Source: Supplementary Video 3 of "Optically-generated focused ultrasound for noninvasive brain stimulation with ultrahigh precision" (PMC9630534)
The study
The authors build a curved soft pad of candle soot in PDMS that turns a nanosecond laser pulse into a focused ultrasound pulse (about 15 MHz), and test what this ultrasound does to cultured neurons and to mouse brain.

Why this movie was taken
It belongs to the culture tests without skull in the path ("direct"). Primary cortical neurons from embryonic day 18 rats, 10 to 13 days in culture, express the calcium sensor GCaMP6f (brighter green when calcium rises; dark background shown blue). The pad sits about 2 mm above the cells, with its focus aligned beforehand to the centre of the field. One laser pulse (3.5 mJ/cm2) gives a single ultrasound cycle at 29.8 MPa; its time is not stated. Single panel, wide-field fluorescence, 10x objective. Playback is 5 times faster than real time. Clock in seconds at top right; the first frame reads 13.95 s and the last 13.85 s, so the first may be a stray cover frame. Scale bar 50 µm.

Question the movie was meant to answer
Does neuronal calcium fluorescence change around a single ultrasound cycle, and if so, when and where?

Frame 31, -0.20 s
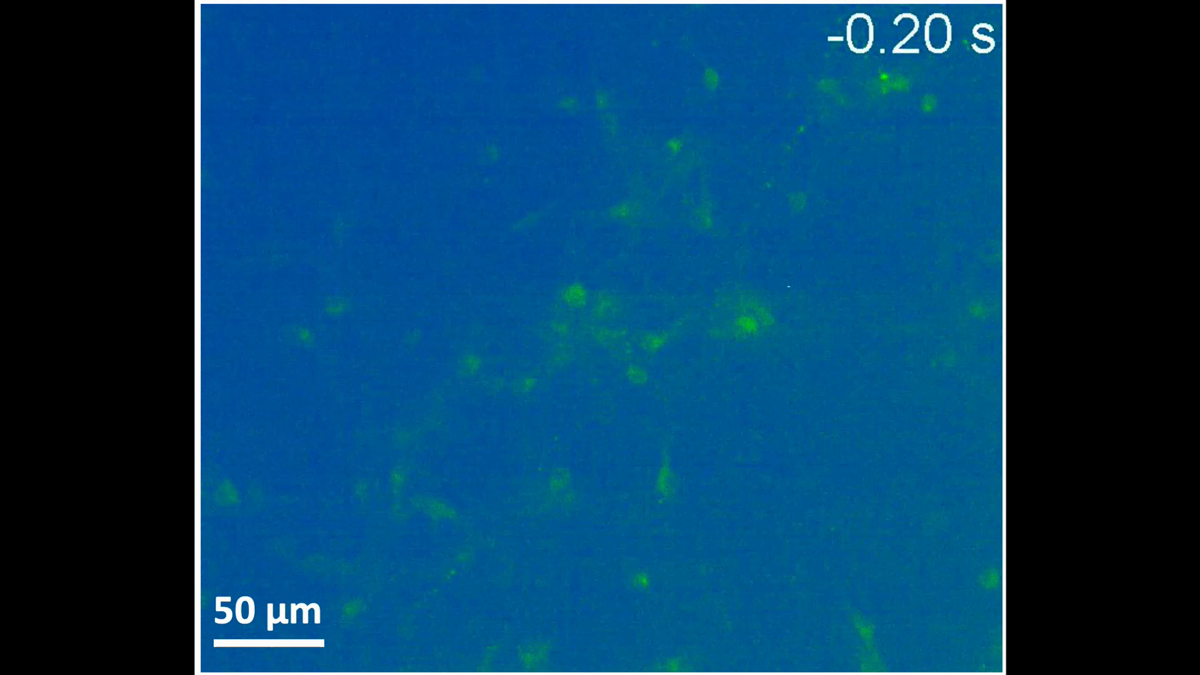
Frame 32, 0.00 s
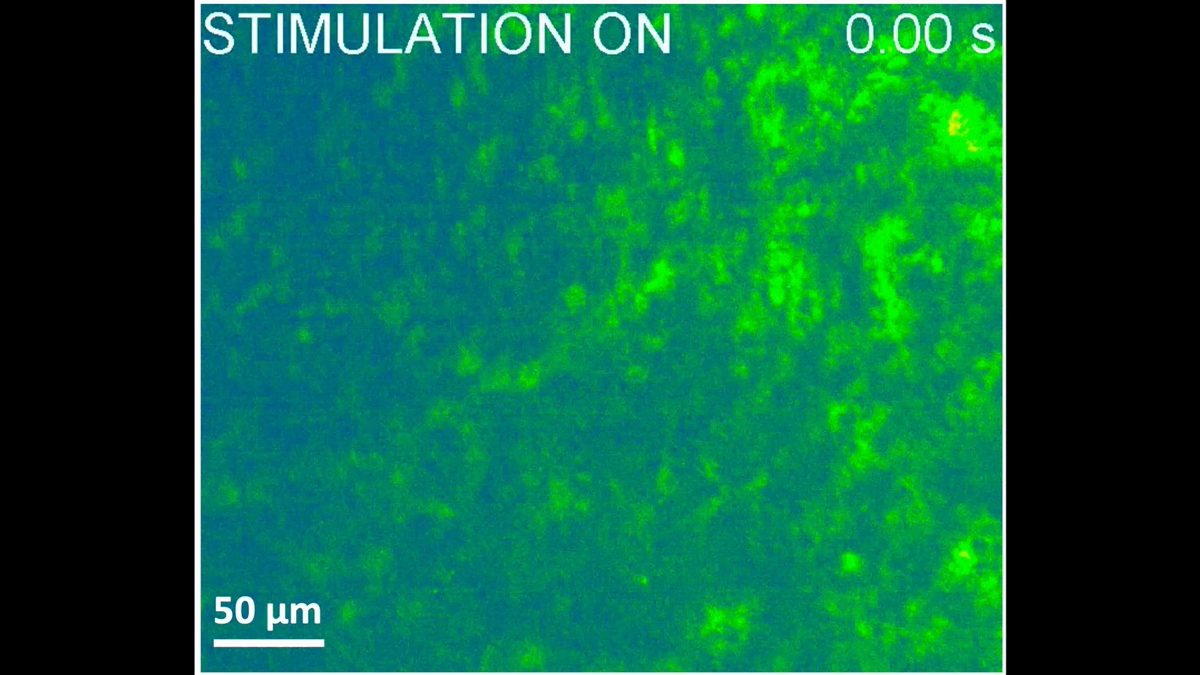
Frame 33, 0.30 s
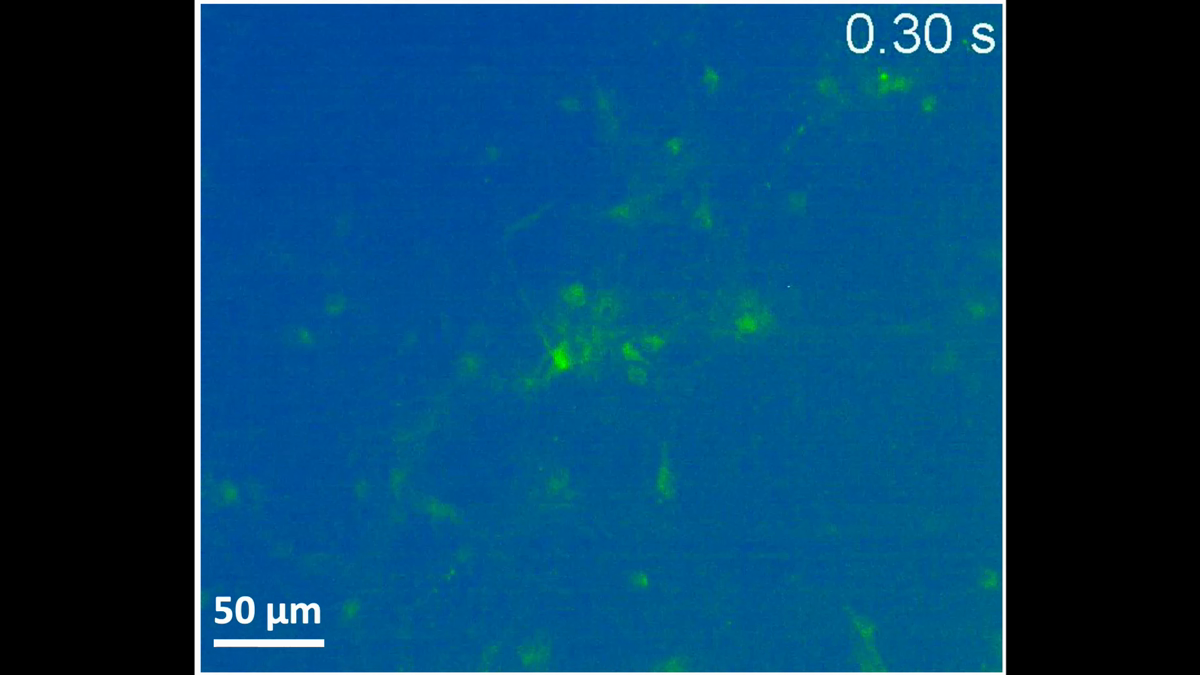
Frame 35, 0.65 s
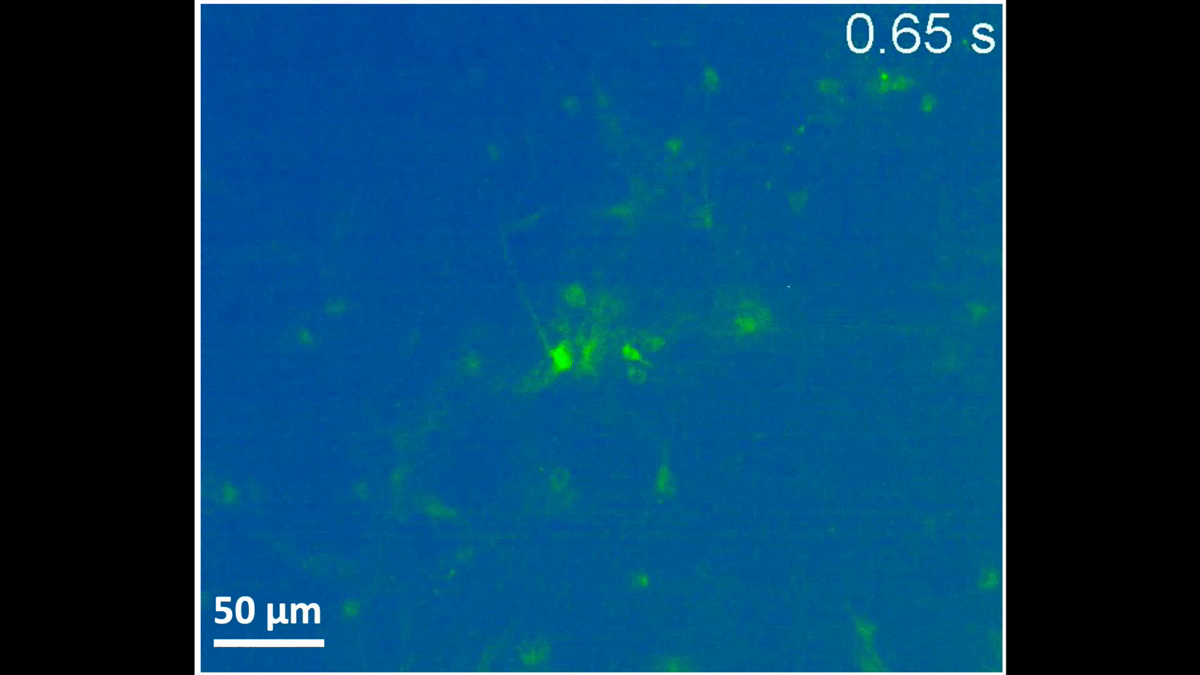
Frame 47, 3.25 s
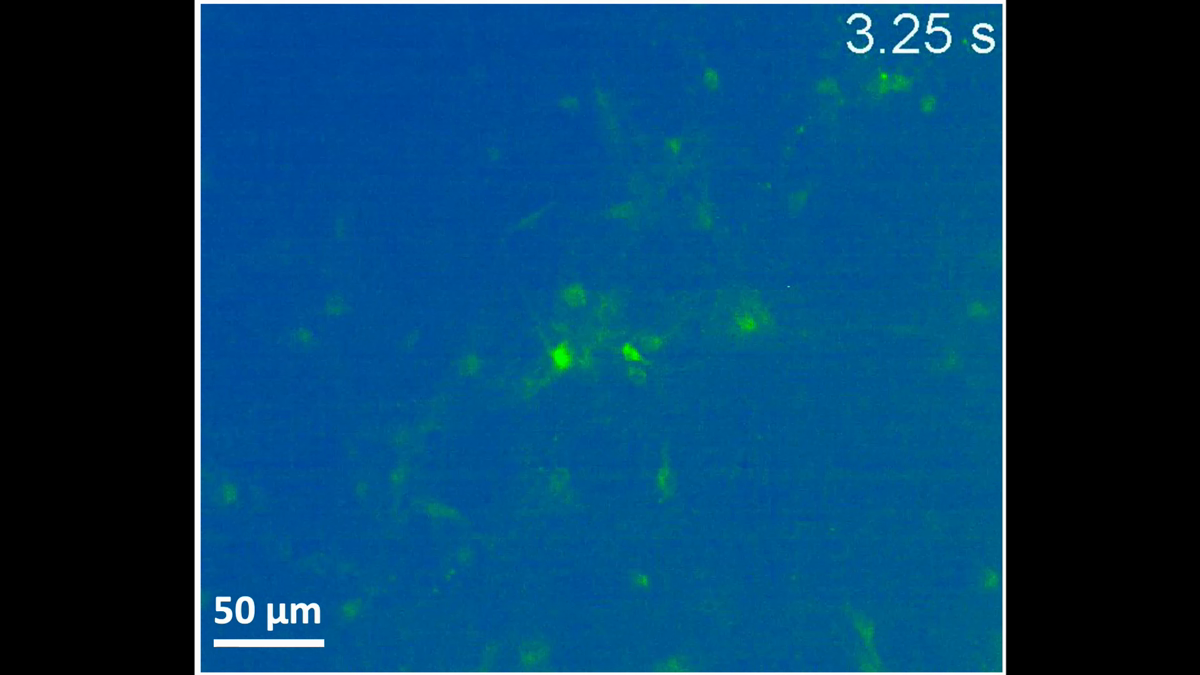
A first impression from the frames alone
The two responders straddle the geometric centre of the displayed field, where the focus was said to be aligned. Seen: the midpoint of the two strongest responders lies roughly 10 µm from the centre of the displayed field, judged by eye with the scale bar, and the response patch is about 60 µm wide. Background: the focus was aligned beforehand to the field centre. Established: 15 MHz in water has a wavelength near 100 µm, so a focal zone of tens of µm to about 100 µm is plausible. Inference: a chance local burst would have to fall at the aimed point as well as at the aimed time, which makes coincidence less likely. Caution: the view is small for a 10x objective, so it may have been cropped around the responders afterwards, which would make the match circular.

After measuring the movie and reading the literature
Responding neurons sit mid-picture, but picture may be cropped
The two nerve cells that light up after the ultrasound pulse do lie on either side of the middle of the picture, as the paper says, but the picture may be a small cut-out of a larger camera view, so being in the middle is not independent proof that the ultrasound was aimed there.

The tests that would decide this are missing: no uncropped frame, no recorded focus position, no moved-focus or sham recording. What follows rests on one movie, one pulse and two responding cells.

After the pulse, two neurons in a central clump brighten for seconds. They do straddle the middle of the picture: their midpoint is about 8.5 µm from centre, and the patch is 41 to 52 µm wide depending on threshold. Their rise is 54 to 74 times baseline noise. The stimulation-frame flash is field-wide and has gone by 0.30 s in non-responders, so it does not produce the patch. None of 35 cell-like spots outside an 83 µm central circle responds, against two of six inside. That inner count depends on how spots are found: using pre-stimulus images alone it is one of eight, because the responders were dim beforehand. The silence of the outer field is the sturdy part.

The first reader argued that hitting the aimed point makes chance less likely, and warned that a crop would make this circular. The warning has support. In the transcranial movie the single responder sits 50 µm from centre. The paper's figure shows the same cells in a wider frame, with that neuron near the middle of its width, and the text says it was in the middle of the field of view. Top and right edges agree and the left and bottom differ, so that movie is a crop whose centre is about 55 to 60 µm from the figure's. The bead movie is three times wider than the movie studied here. Against this, Figure 3b shares the movie's framing exactly, so a crop of this recording is inferred and has not been seen; a camera region set around the aligned focus would look the same. The two also disagree in scale bar by about 1.5-fold.

A pulse-driven response remains most likely: no spot shows an onset jump in the six seconds before it, and both cells are up in the first frame after the flash. But two later events occurred with no new pulse, one of them in the left responder itself at about 13 s, so chance is not negligible in a single trial. Mechanism, and whether one cell recruited the other, are untested.

The paper already reports activation only at the field centre. A related fibre study performed the missing test by moving its source among three neurons. What remains is a caution about using the displayed centre as evidence of aim.

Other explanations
1. Focus really at displayed centre, so centring is meaningful (about 45%; the main rival). For: Methods alignment; 0 of 35 outer spots respond. Against: S4/Fig. 4b show frame choice; no wider S3 field.
2. Chance spontaneous activity at pulse time (about 8%). For: two later events without a new pulse, one in the left responder itself; one trial, chosen as representative. Against: no onset jump in about 6 s before the pulse; both cells raised in the first post-flash frame (0.30 s).
3. Light flash as sole cause (about 3%). Against: field-wide flash gone by 0.30 s in non-responders; the paper reports no activation by 2% light alone, a control I could not see.
4. One cell driven directly, the other recruited by it (about 25%, compatible with a pulse cause). For: right cell rises more slowly (54, 66, 102, 122, 136 against 77, 149, 182, 188). Against: left values may be compressed by the display; no blocker, slow frames.
5. Membrane injury (about 10%, compatible with a pulse cause). Against: signal mostly falls back by 12 s; paper shows three repeats in another field. Untested here.

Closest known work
Nearest opened: PMC9630534, the source: the same claim. Left over as new is only a caution: the S4/Fig. 4b framing difference and the S3/Fig. 3b scale-bar mismatch.
PMC8277806 (opened passages): tapered fibre emitter, GCaMP6f rat cortical neurons; the emitter is moved among three neurons about 25 µm apart and only the targeted one responds. This is the moved-source test missing here, but with a fibre at contact range.
PMC9669258 (opened passages): candle-soot fibre; responses within about 200 µm of each of two fibres.
PMC7021819 (abstract only): fibre optoacoustic stimulation at submillimetre precision.
PMC8789820 (abstract only): focused ultrasound excites cultured cortical neurons by a mechanosensitive calcium route; mechanism, not position.

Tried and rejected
A chance calculation for two responders among the central spots (p about 0.02) was dropped: it depended on finding spots in post-stimulus images and on a centre that may have been chosen. Noise autocorrelation gave no raw pixel size, and hot-pixel matching between S3 and S4 had one clear isolated candidate each, so neither was used. The first bead-circle detection was wrong and was replaced (centre +271, +126 µm, diameter about 110 µm). Bead spacing was too crowded to calibrate scale. My jump detector missed the left cell's frame-95 rise because it skips the last frames; it was read from the trace.

